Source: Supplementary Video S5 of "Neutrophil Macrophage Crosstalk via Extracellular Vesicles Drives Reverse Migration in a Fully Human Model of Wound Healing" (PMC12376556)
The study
The authors build a fully human microphysiological model of a wound in a collagen gel. A hollow lumen lined with human endothelial cells (HUVEC) lies beside a spheroid of human dermal fibroblasts that acts as the injury site. The spheroid is either heat-killed (sterile injury) or infected with bacteria (non-sterile injury). Primary human neutrophils, with or without pre-treatment with extracellular vesicles (EVs) from macrophages, are put into the lumen and filmed.

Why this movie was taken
It is one of the non-sterile injury conditions. By its caption number, the neutrophils were pre-treated with EVs from M2-polarized macrophages; a companion movie uses M1 EVs, and the frames carry no label to confirm which this is. Neutrophils are unstained and seen in brightfield. Green is GFP-tagged Staphylococcus aureus in the spheroid. Single panel. The printed clock runs from 00:00 to 01:37 h:min over 98 frames, about 1 min apart (the legend says 3 min). Red scale bar 50 µm.

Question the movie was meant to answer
How do the neutrophils behave over time in relation to the infected spheroid: do they move, where, and how many?

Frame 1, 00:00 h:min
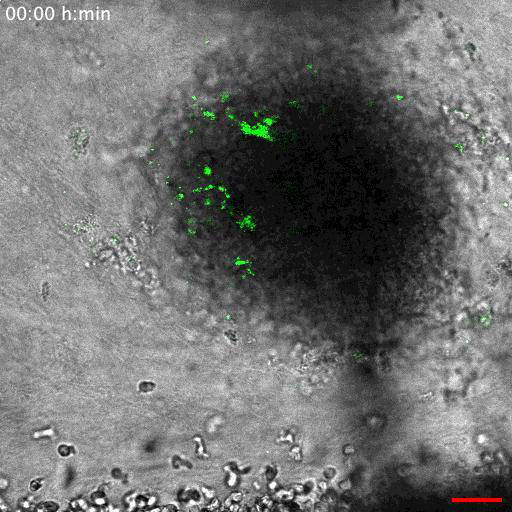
This is a human infection site rebuilt in collagen: an endothelium-lined vessel packed with neutrophils faces a ball of dermal fibroblasts carrying *Staphylococcus aureus*. In tissue, bacterial products such as formylated peptides and phenol-soluble modulins, together with host chemokines such as CXCL8 and lipids such as LTB4, draw neutrophils across the endothelium. They then crawl amoeboidly, an actin-rich front pulling and a myosin-driven rear squeezing, to engulf the bacteria. The experiment asks whether macrophage EVs, probably from M2 cells here, alter how many neutrophils leave, where they go and whether they persist.

Recruitment has already begun at clock zero. Neutrophils crowd along the presumed lumen border, and roughly a dozen lie in the adjoining collagen, with one well ahead, partway to the spheroid. Several are elongated or bent, shapes typical of polarized, crawling cells, while others remain round; direction cannot be judged from one frame. GFP-*S. aureus* forms clusters and chains mainly within one flank of the spheroid, with a few foci among granular cells or debris around it. The dense core may hide more bacteria, since it blocks light. No clear neutrophil accumulation is visible at the bacteria, although granular clumps at the margin cannot be identified with certainty.

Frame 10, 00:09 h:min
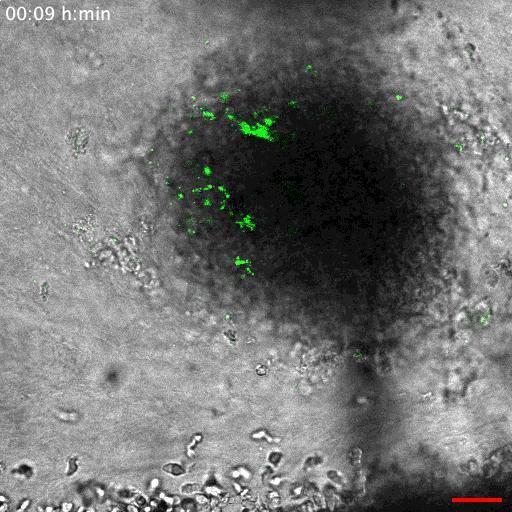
Neutrophils are crawling through the collagen fast, but each on its own course. The lone cell ahead of the others first travels almost parallel to the vessel, then turns toward the spheroid. It covers about 115 µm in 9 minutes, or 12-13 µm/min, assuming it is the same cell that fades from focus around minute 4 and reappears elongated. By minutes 8-9 it is rounded and has slowed beside granular material at the spheroid's edge. It may have met bacteria, debris or a local attractant, or simply paused between steps; no engulfment is visible.

A second, out-of-focus neutrophil advances roughly 80 µm away from the vessel, obliquely. Another near the lumen repeatedly bends and stretches with little net movement, so its active cortex is not producing traction in one direction. Such variety could reflect differences in priming, matrix pores or shallow gradients.

Most neutrophils remain at the lumen border, and the main GFP-*S. aureus* clusters are essentially unchanged. Motility is thus established, but mass recruitment or bacterial clearance is not.

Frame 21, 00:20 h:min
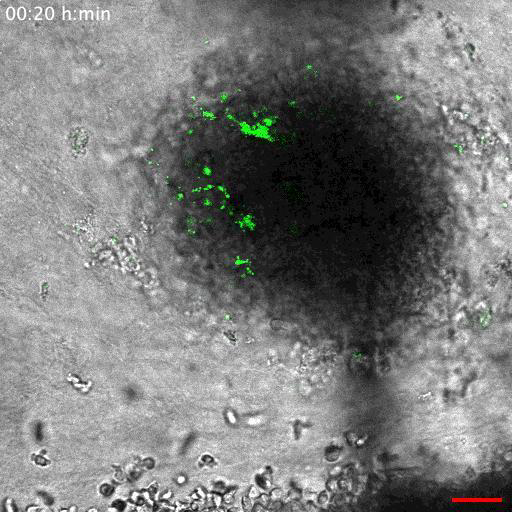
A scout neutrophil has now reached the spheroid, so the earlier pause was temporary. The lone leading cell stretches out and covers about 30 µm within two minutes, then slows sharply and stays near the margin. By minute 20 only a faint oval remains slightly deeper, probably the same cell leaving focus or entering the rim. Local attractant, adhesion or denser matrix could have stopped it; no bacterial uptake is visible.

The neutrophils behind it move actively but steer poorly. On the side away from the dark column, one elongates away from the vessel, forks at minute 14, turns almost parallel to the vessel and then largely stalls while still changing shape. Forking suggests competing actin-rich fronts probing collagen pores, with one winning. Two cells in mid-gel shift position without clearly nearing the spheroid, and an out-of-focus cell wanders back and forth.

A few cells thus explore ahead of the crowded lumen border, without a coordinated wave. The main *S. aureus* clusters persist.

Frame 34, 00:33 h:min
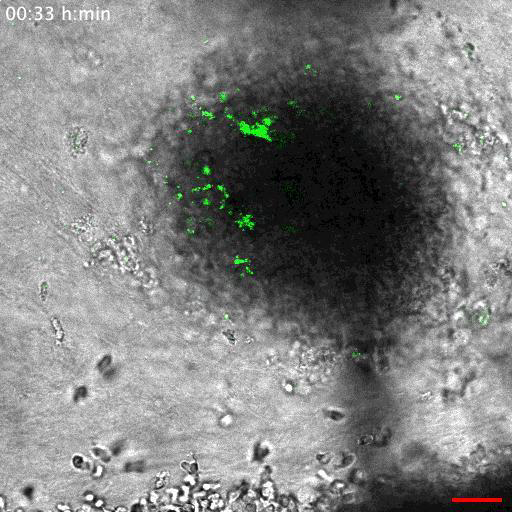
Neutrophils keep leaving the lumen border, but their paths now include clear reversals, so they are searching the gel more than homing on the spheroid. On the side away from the dark column, an out-of-focus cell advances about 85 µm into the collagen by minute 29, then retreats about 50 µm by minute 33. The earlier forked cell was only stalled: it resumes, wanders outward, and what is probably the same cell then returns at roughly 14 µm/min. Such turns suggest intact locomotion with a weak or conflicting gradient, though collagen pores could also redirect them.

Even touching the target does not end the search. Nearer the spheroid's foot, another cell covers about 70 µm in 6 minutes and reaches the granular rim by minute 26, then turns round and backs about 40 µm toward the vessel by minute 29 before drifting sideways beside the dark column. Two mid-gel neutrophils overlap, separate and come together again, perhaps at different depths, with no lasting swarm. The earlier scout's oval is gone; entry and focus loss look alike.

The main GFP-*S. aureus* clusters persist, with no visible sign of clearance.

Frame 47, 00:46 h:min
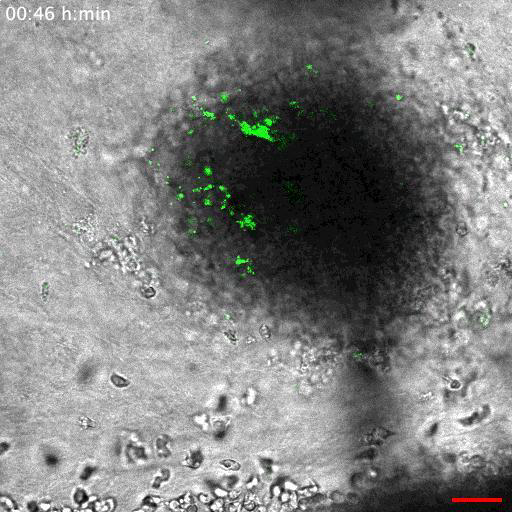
Neutrophils now reach the infected spheroid one by one, so the earlier impression of search rather than homing needs qualifying: some paths do end at its margin. The elongated cell away from the dark column first drifts sideways, then turns and crawls to the granular clump there, gaining about 100 µm net in 13 minutes; by minute 46 it is rounded and slower. A second neutrophil lingers in mid-gel, repeatedly changing shape, until about minute 42, then covers roughly 35 µm in two minutes to the spheroid's foot. This suggests stronger guidance close to the target, or simply a favourable pore; neither cell visibly takes up GFP-bacteria. On the far flank, beyond the dark column, a third emerges from the dark rim at minute 44 and stretches along it, so at least one cell has already been inside or behind the spheroid.

Behind them, recruitment broadens modestly. More neutrophils occupy the gel near the lumen, and several now crawl beyond the dark column. A few gather in a loose group far from visible bacteria, possibly at different depths, so swarming is not established. The *S. aureus* clusters persist.

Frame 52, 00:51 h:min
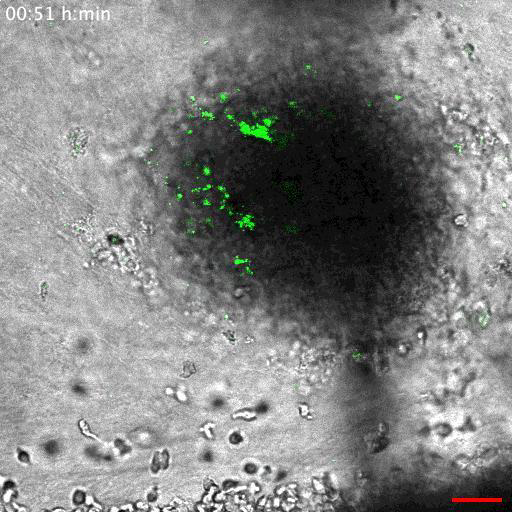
Most neutrophils that reach the spheroid do not stop there: they patrol its margin and start to enter it. The cell that had rounded up at the granular clump was only pausing. From minute 47 it re-elongates and crawls along the clump at roughly 17 µm/min, skirting the spheroid rather than heading inward, perhaps following local cues or debris. A faint GFP tint over it at minute 51 could be uptake, overlap or autofluorescence. The neutrophil at the spheroid's foot instead moves about 45 µm inward, slowing midway, and dims within the rim. In projection it is now some 30 µm from a GFP-*S. aureus* cluster, the clearest approach to bacteria so far, though depth is unknown. The exception is the cell on the far flank, which changes shape but stays within about 10 µm of one spot on the rim, as if held by adhesion or a local cue.

Behind them, one neutrophil crosses the gel at about 14 µm/min, mostly parallel to the vessel. The loose mid-gel group disperses, arguing against a swarm. Just beyond the dark column, two more cells now reach the rim. Supply from the lumen border continues, and the main *S. aureus* clusters persist.

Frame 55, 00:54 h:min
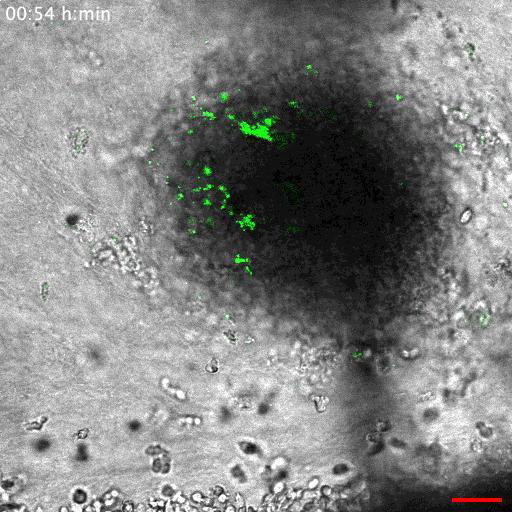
Reaching the infection holds some neutrophils but not others: one now leaves the margin, another probes deeper, and the one on the far flank keeps its place on the rim. The cell that patrolled the granular clump moves about 45 µm along it at roughly 15 µm/min and reaches its outer end, farther from the spheroid. The faint GFP tint does not travel with it, which weakens the earlier suggestion of uptake. It may be following local debris cues, or have lost or desensitized to the attractant signal.

The neutrophil inside the rim instead stretches toward a GFP-*S. aureus* cluster at minute 52, to within about 10 µm in projection, then disappears. It could have gone deeper or out of focus; engulfment is not shown.

In the gel, guidance remains weak. An out-of-focus cell advances, then retreats about 30 µm; others move parallel to the vessel, one joining a pair near the lumen. Another retracts its long tail and compacts without net progress. The main bacterial clusters persist.

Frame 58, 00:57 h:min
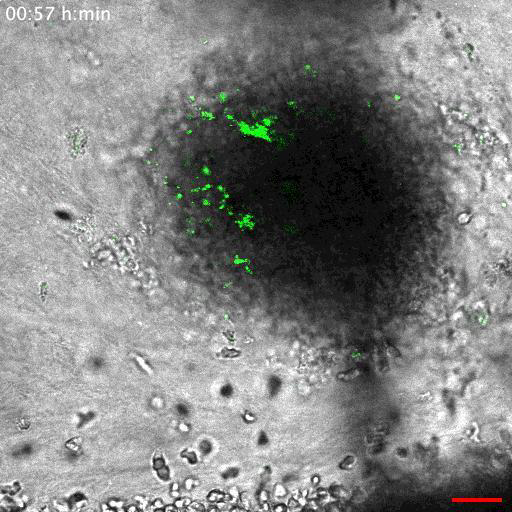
Directed arrival at the spheroid's foot is gaining ground, though guidance still differs from cell to cell. A forked neutrophil beside the dark column streamlines and crawls about 40 µm in 3 minutes, joining two elongated cells near a small GFP-*S. aureus* focus. Another extends a thin front along the foot at minute 56. Its body then follows by roughly 20 µm within a minute, as expected if the front gains a hold before the rear contracts. This is probably convergence on local cues, but three cells do not make a swarm.

A faint GFP signal over a neutrophil-sized outline appears in the rim at minute 55 and persists, near where the deeper cell vanished. It may be that cell refocusing with ingested bacteria; overlap or autofluorescence is equally possible.

Elsewhere, the cell at the granular clump backs inward briefly, then elongates and leaves outward. A slender mid-gel cell crawls steadily away from the vessel at about 13 µm/min, heading beside the spheroid. The main bacterial clusters persist.

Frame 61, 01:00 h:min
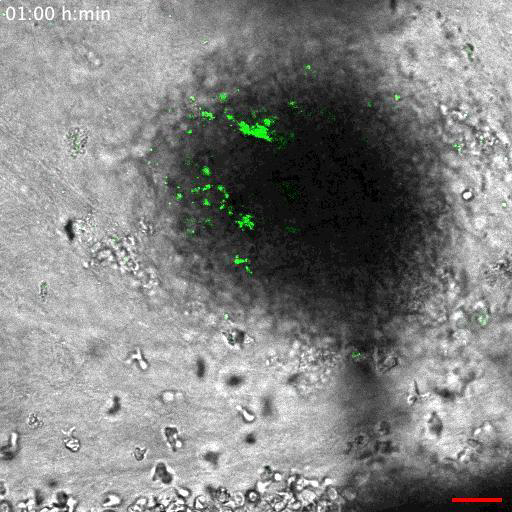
Neutrophil guidance stays patchy: some cells advance persistently while others stall or turn back. An out-of-focus cell in the gel advances steadily toward the spheroid, about 45 µm in 3 minutes. The slender cell that had been crawling beside it instead stops and splits its front into a Y, probably as two actin-rich protrusions compete.

At the spheroid's foot, the cell that had been extending along the margin compacts, pauses, then moves about 18 µm inward onto granular material bearing a weak GFP speckle. This is contact in projection, not demonstrated uptake. The group beside the dark column loosens; one elongated cell probably turns back toward the vessel, so convergence there was brief.

The faint GFP signal in the rim vanishes by minute 58, while an outline without visible GFP appears nearby for one frame, so ingestion remains unsupported. The cell at the granular clump did not leave, as I suggested; it lingers and turns slightly inward. The main *S. aureus* clusters persist.

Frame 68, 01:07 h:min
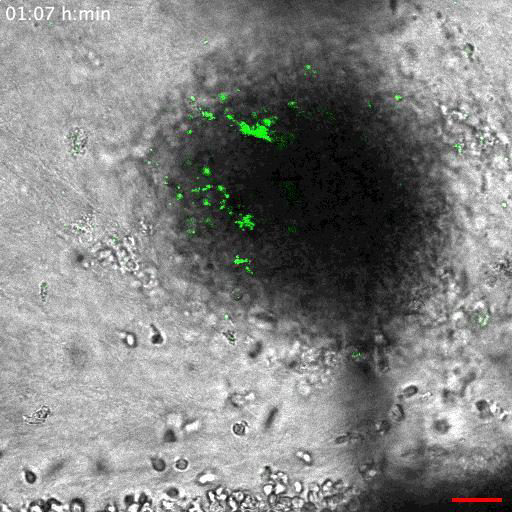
A neutrophil in the rim now gives the best hint of bacterial uptake so far. At minute 65 a faint GFP speckle appears beside the lowest main *S. aureus* cluster, resolves into a neutrophil-sized outline, and moves about 30 µm away over two minutes. GFP that travels suggests ingested or surface-bound bacteria; autofluorescence or tracking over bacteria at another depth remains possible, and the cluster itself has not visibly shrunk.

Retention elsewhere ends. The neutrophil that had stayed on the far flank crawls off the rim and leaves outward by minute 62, after nearly 20 minutes there. At the foot, the neutrophil that touched the speckled granular material probably leaves along the margin by minute 61. The speckle stays behind, so contact there led to no visible uptake.

In the gel, the Y-shaped cell resolves its split. A second neutrophil catches up and, judging by its darker outline, overtakes it, covering about 80 µm in 7 minutes; both end nearer the spheroid, through a shared cue or collagen path. Others still steer poorly: one near the lumen crawls parallel to it, and the forked cell beyond the dark column compacts without net approach. Main bacterial clusters persist.

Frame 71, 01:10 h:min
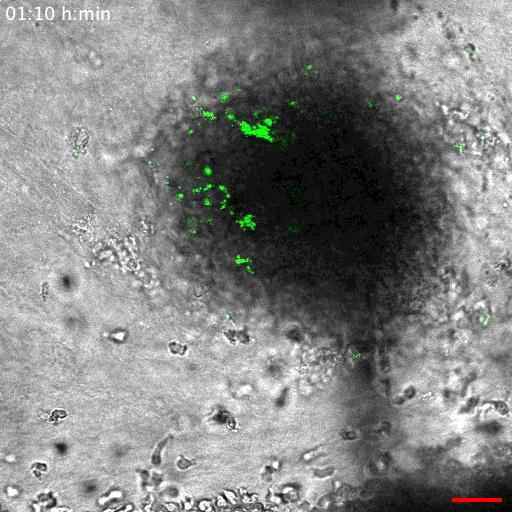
The neutrophil that may carry *S. aureus* crawls farther through the rim, which strengthens the case for uptake or surface binding. It stretches at minute 68 and moves roughly 35 µm in two minutes, laterally away from the lowest main cluster, then slows. Faint GFP specks travel with its outline. Autofluorescence remains possible, and the main bacterial clusters persist.

Another cell, probably a neutrophil emerging from the rim, comes outward about 30 µm into contact with the stationary speckled body at the foot. Contact in projection does not show engulfment.

The two neutrophils I linked to a shared cue now diverge, weakening that idea. The trailing cell backs off slightly and stalls; the other swings its protrusion around and crawls about 20 µm along the foot, suggesting a new dominant front. In mid-gel, one cell travels at about 14 µm/min, mostly parallel to the vessel, until it overlaps a neighbour. Near the lumen, another first extends a thin front toward the spheroid, then begins drawing its body after it.

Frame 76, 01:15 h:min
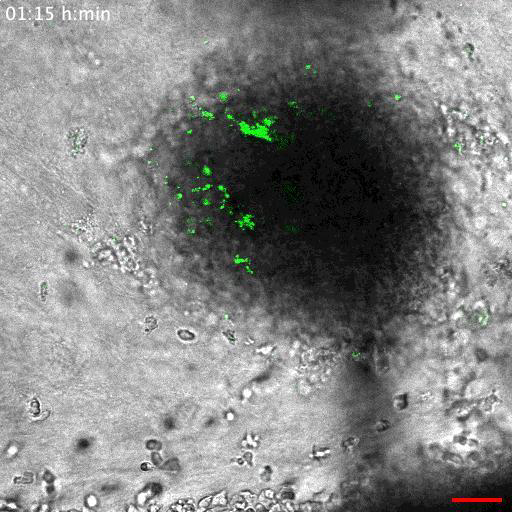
Neutrophils are being drawn toward the spheroid from two sides, but contact still does not hold them. On the far flank, one comes in from the outer side at minute 71, crosses more than 50 µm in two minutes and stops against a GFP-*S. aureus* focus there, then slips about 20 µm past it by minute 75 without carrying visible GFP. At the foot, the two cells that had diverged now both turn inward: the trailing one resumes, covering about 35 µm in 5 minutes, and the leader advances about 15 µm, repeatedly stretching and compacting. Their renewed approach revives the idea of a shared local cue, though collagen tracks could also guide them.

The neutrophil touching the speckled body detaches by minute 74 and crawls about 20 µm along the foot, leaving the GFP behind. That contact again produced no visible uptake.

The possible carrier of *S. aureus* compacts at minute 71 with faint GFP still over it, then fades within a minute to a faint ring without GFP before disappearing. Focus loss is likely, so ingestion remains unproven.

Nearer the lumen, the long-fronted cell shortens with little net advance and joins a loose group, so its extension did not become sustained crawling. One mid-gel neutrophil backs about 25 µm toward the vessel. The main bacterial clusters persist.

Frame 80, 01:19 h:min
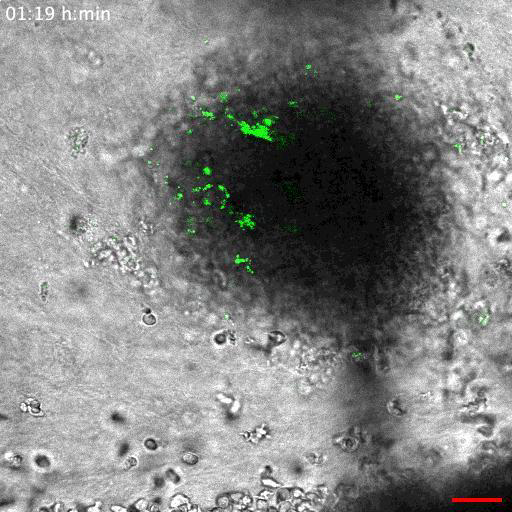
Neutrophils are converging again on the spheroid's foot, but cells only tens of micrometres apart still respond differently. The leader of the recent pair elongates at minute 77 and crawls along the foot, about 33 µm overall, then rounds up against the stationary speckled body. Repeated visits suggest a local attractant there or a favoured collagen path; the GFP stays put, so uptake is not shown. The trailing cell stays rounded, extending a small protrusion toward the spheroid without gaining ground, which weakens the shared-cue idea. Farther along the foot, an out-of-focus neutrophil advances roughly 30 µm and overlaps a cell already there.

In the gel, two out-of-focus neutrophils pass each other. One moves spheroidward at up to about 16 µm/min before backing slightly, while the other heads back toward the lumen at about 13 µm/min, so speed is intact but direction is not shared. The group near the lumen loosens, and the main *S. aureus* clusters persist.

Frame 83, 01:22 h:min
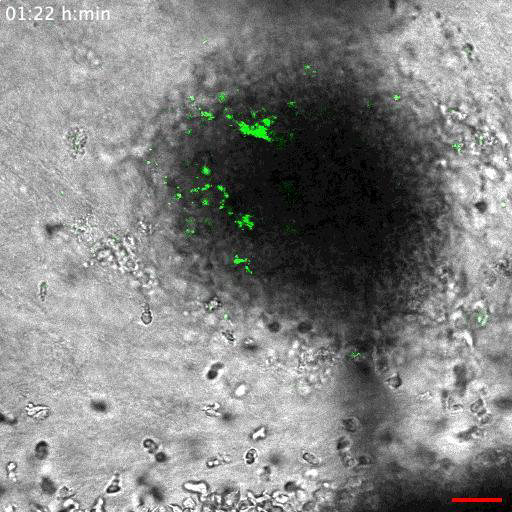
Neutrophils keep exchanging at the spheroid's foot rather than accumulating. The one that rounded up against the speckled body elongates and retreats about 35 µm toward the vessel, fastest in the last minute. The GFP speck stays behind, so this visit also ends without visible uptake. As it leaves, another neutrophil comes into view in the rim and moves roughly 15 µm outward by minute 81, then stalls. Faint GFP lies along its edge at minutes 81 and 82, over a place where weak signal is also present without a cell, so overlap explains it as well as cargo. Farther along, the two overlapping cells separate, one gliding about 30 µm along the foot, so their contact was brief.

Approach continues elsewhere. A neutrophil beside the dark column gains about 27 µm toward the spheroid, over half of it in the first minute, then slows near the margin, perhaps on denser matrix or local adhesion. On the far flank, two rounded cells now sit near the GFP focus and an out-of-focus one advances about 35 µm toward the rim. The trailing cell's protrusion lengthens toward the spheroid while its body barely follows, suggesting polarity without enough traction. The main *S. aureus* clusters persist.

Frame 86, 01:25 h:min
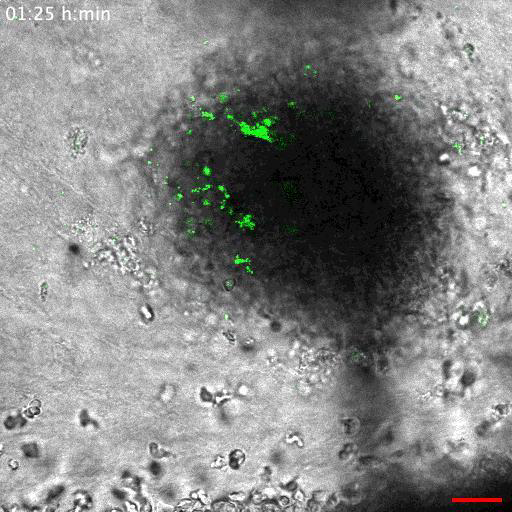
A neutrophil reaches bacteria beside the dark column and may be picking some up. The one that had slowed near the margin elongates at minute 83, then crawls along the rim, about 40 µm in 3 minutes in all, until it lies against a small GFP-*S. aureus* speck. The speck dims at minute 85; shading by the overlying cell could do this as well as uptake.

In the rim, the cell that had come outward and stalled moves about 25 µm inward, to roughly 20 µm from the lowest main cluster in projection. GFP is absent from it at minute 83 and returns at minutes 84-85, close to where a similar signal appeared at minutes 55-57. A fixed weak source seen through passing cells is therefore as likely as ingestion or surface binding.

On the far flank, an out-of-focus neutrophil completes its approach and sinks into the rim, while two rounded cells stay near the GFP focus. The trailing cell at the foot loses its long front within a minute and rounds up, as expected if protrusion never gained a firm hold, then re-elongates almost in place. The cell retreating from the foot probably continues about 25 µm toward the vessel and touches a neighbour. The out-of-focus cell at the granular clump comes back toward it. The main bacterial clusters persist.

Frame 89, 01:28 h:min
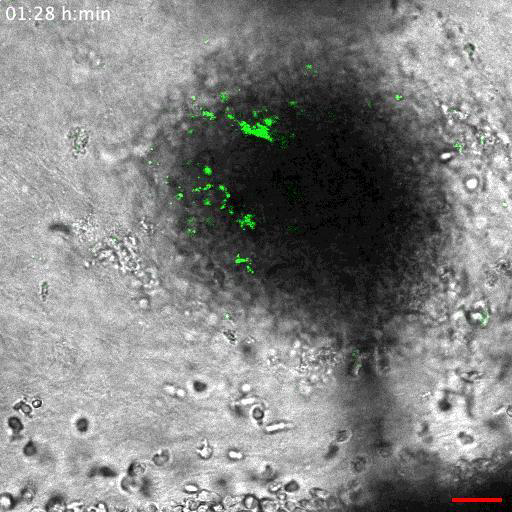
A neutrophil now draws GFP away from a bacterial speck, the strongest sign of uptake so far. The cell that settled on the speck beside the dark column brightens with GFP at minute 86, and by minutes 87-88 part of that signal has moved about 10 µm toward the vessel with its sharpening outline, while a weaker remainder stays in the rim. Overlap alone would leave the signal in place; ingestion and surface binding both fit.

Other contacts differ. The rim cell near the lowest *S. aureus* cluster slips about 10 µm outward by minute 86, stays there, then fades to a faint outline. No clear GFP goes with it, which weakens the case for uptake there. On the far flank, a rounded neutrophil keeps its place within about 15 µm of a GFP focus, so some cells do linger beside bacteria.

In the gel, a neutrophil coming from near the lumen makes a sustained advance of about 45-50 µm in 3 minutes, fastest over the first two, and joins a loose mid-gel group. Its bent neighbour instead straightens and slides about 20 µm mostly parallel to the vessel, so guidance remains individual or follows collagen tracks. The out-of-focus cell returning to the granular clump turns outward again. The main bacterial clusters persist.

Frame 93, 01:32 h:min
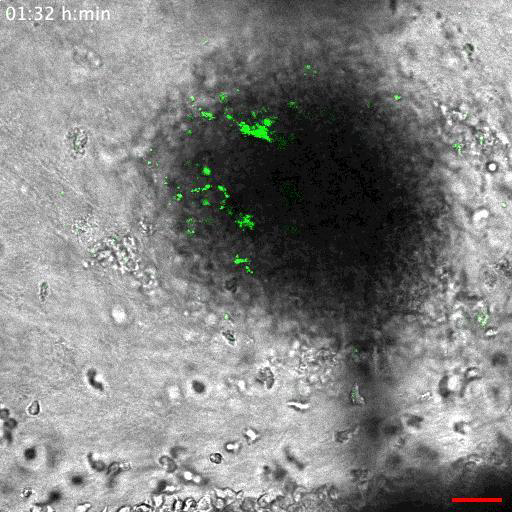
A neutrophil carries *S. aureus* GFP away from the spheroid. The cell beside the dark column pulls clear of the speck and withdraws about 30 µm toward the vessel, mostly in the last minute, with GFP over its body throughout. The speck left in the rim holds only about half its earlier signal while other GFP foci are unchanged, so bacteria have probably been transferred. Surface binding cannot be excluded, and killing is not shown.

No other contact does this. In the rim below the lowest main cluster, a cell lights up with GFP for one frame at minute 91, at almost the same spot as at minutes 55-57 and 85, which points to a fixed weak source rather than cargo. On the far flank, the neutrophil that had stayed beside a GFP focus for about 9 minutes slides across it and leaves outward at minute 92. Beyond the column, another cell seems to slip off a GFP-bearing body, leaving the signal behind.

Guidance remains divided. One mid-gel neutrophil probably advances about 30 µm to the foot, while a slender neighbour slides away, nearly parallel to the vessel, forking on the way. Another crosses open collagen steadily, about 45 µm in 4 minutes. The out-of-focus cell by the granular clump finally leaves, covering nearly 60 µm outward. The main bacterial clusters persist.

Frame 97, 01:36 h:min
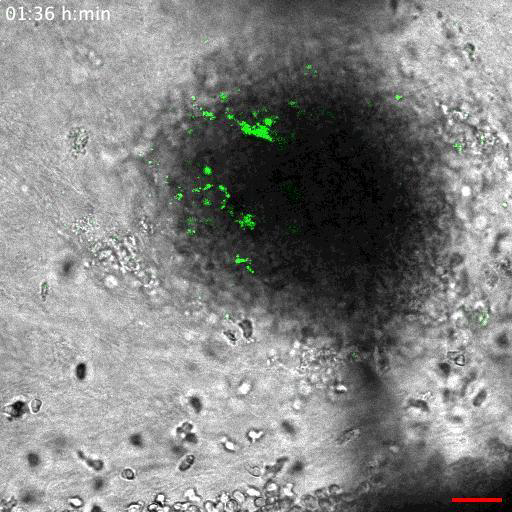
Neutrophils are still reaching the infected spheroid singly, and the one carrying bacteria loses its GFP. It holds its place until about minute 93, then shifts some 15 µm sideways; GFP still marks it at minute 94, weakens at 95 and is gone at 96, although the cell probably remains in view. In other work, neutrophil oxidants quench GFP in ingested *S. aureus* as the bacteria are killed (PMC9900177), but loss within two minutes could equally be release or a focus change. The speck it left behind stays dim.

The neutrophil that had advanced to the foot crawls another 50 µm or so in 4 minutes, fastest around minute 95, and stops against the stationary speckled body. Yet another visit there fits a local attractant or an easy collagen path; no uptake is visible. An out-of-focus cell heads for the granular clump at about 20 µm/min, perhaps the one that left, returning.

Elsewhere, one mid-gel neutrophil reshapes repeatedly with little progress, another slips toward the vessel, and several gather loosely near the lumen. After 96 minutes, locomotion remains vigorous, but arrival is sparse and mostly transient, and the main bacterial clusters persist.

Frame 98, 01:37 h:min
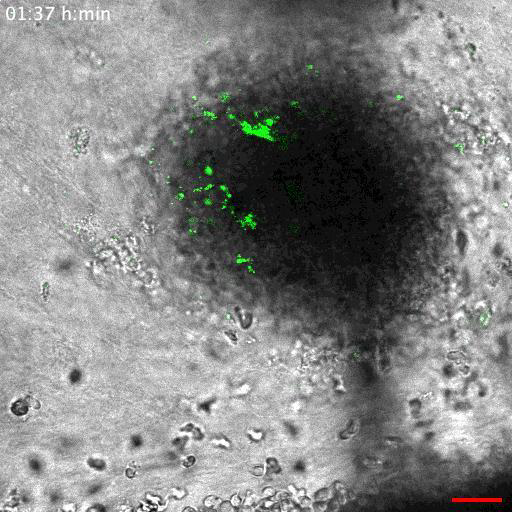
Neutrophils are still probing the infected margin as the film ends, and the one at the spheroid's foot again fails to stay put. It bends, leaves the speckled body and shifts about 10 µm inward, drawing level with a small GFP-*S. aureus* speck in projection. The signal stays where it was, so uptake is not shown. Beyond the dark column, two overlapping neutrophils separate, one slipping roughly 10 µm toward the vessel. Nearer the lumen, a long-tailed cell retracts its rear and compacts, probably through myosin-driven contraction, while a mid-gel neighbour sends out angular protrusions and slides mostly parallel to the vessel. The out-of-focus cell approaching the granular clump has nearly stalled.

Over 97 minutes, the neutrophils have shown vigorous locomotion with only a modest bias toward the spheroid: many search the gel, some reach the rim at the foot or far flank, few stay long. The main bacterial clusters persist; one small speck lost about half its GFP to a visiting neutrophil, but ingestion and killing are unproven. Without a control here, this pattern cannot be attributed to the EVs.

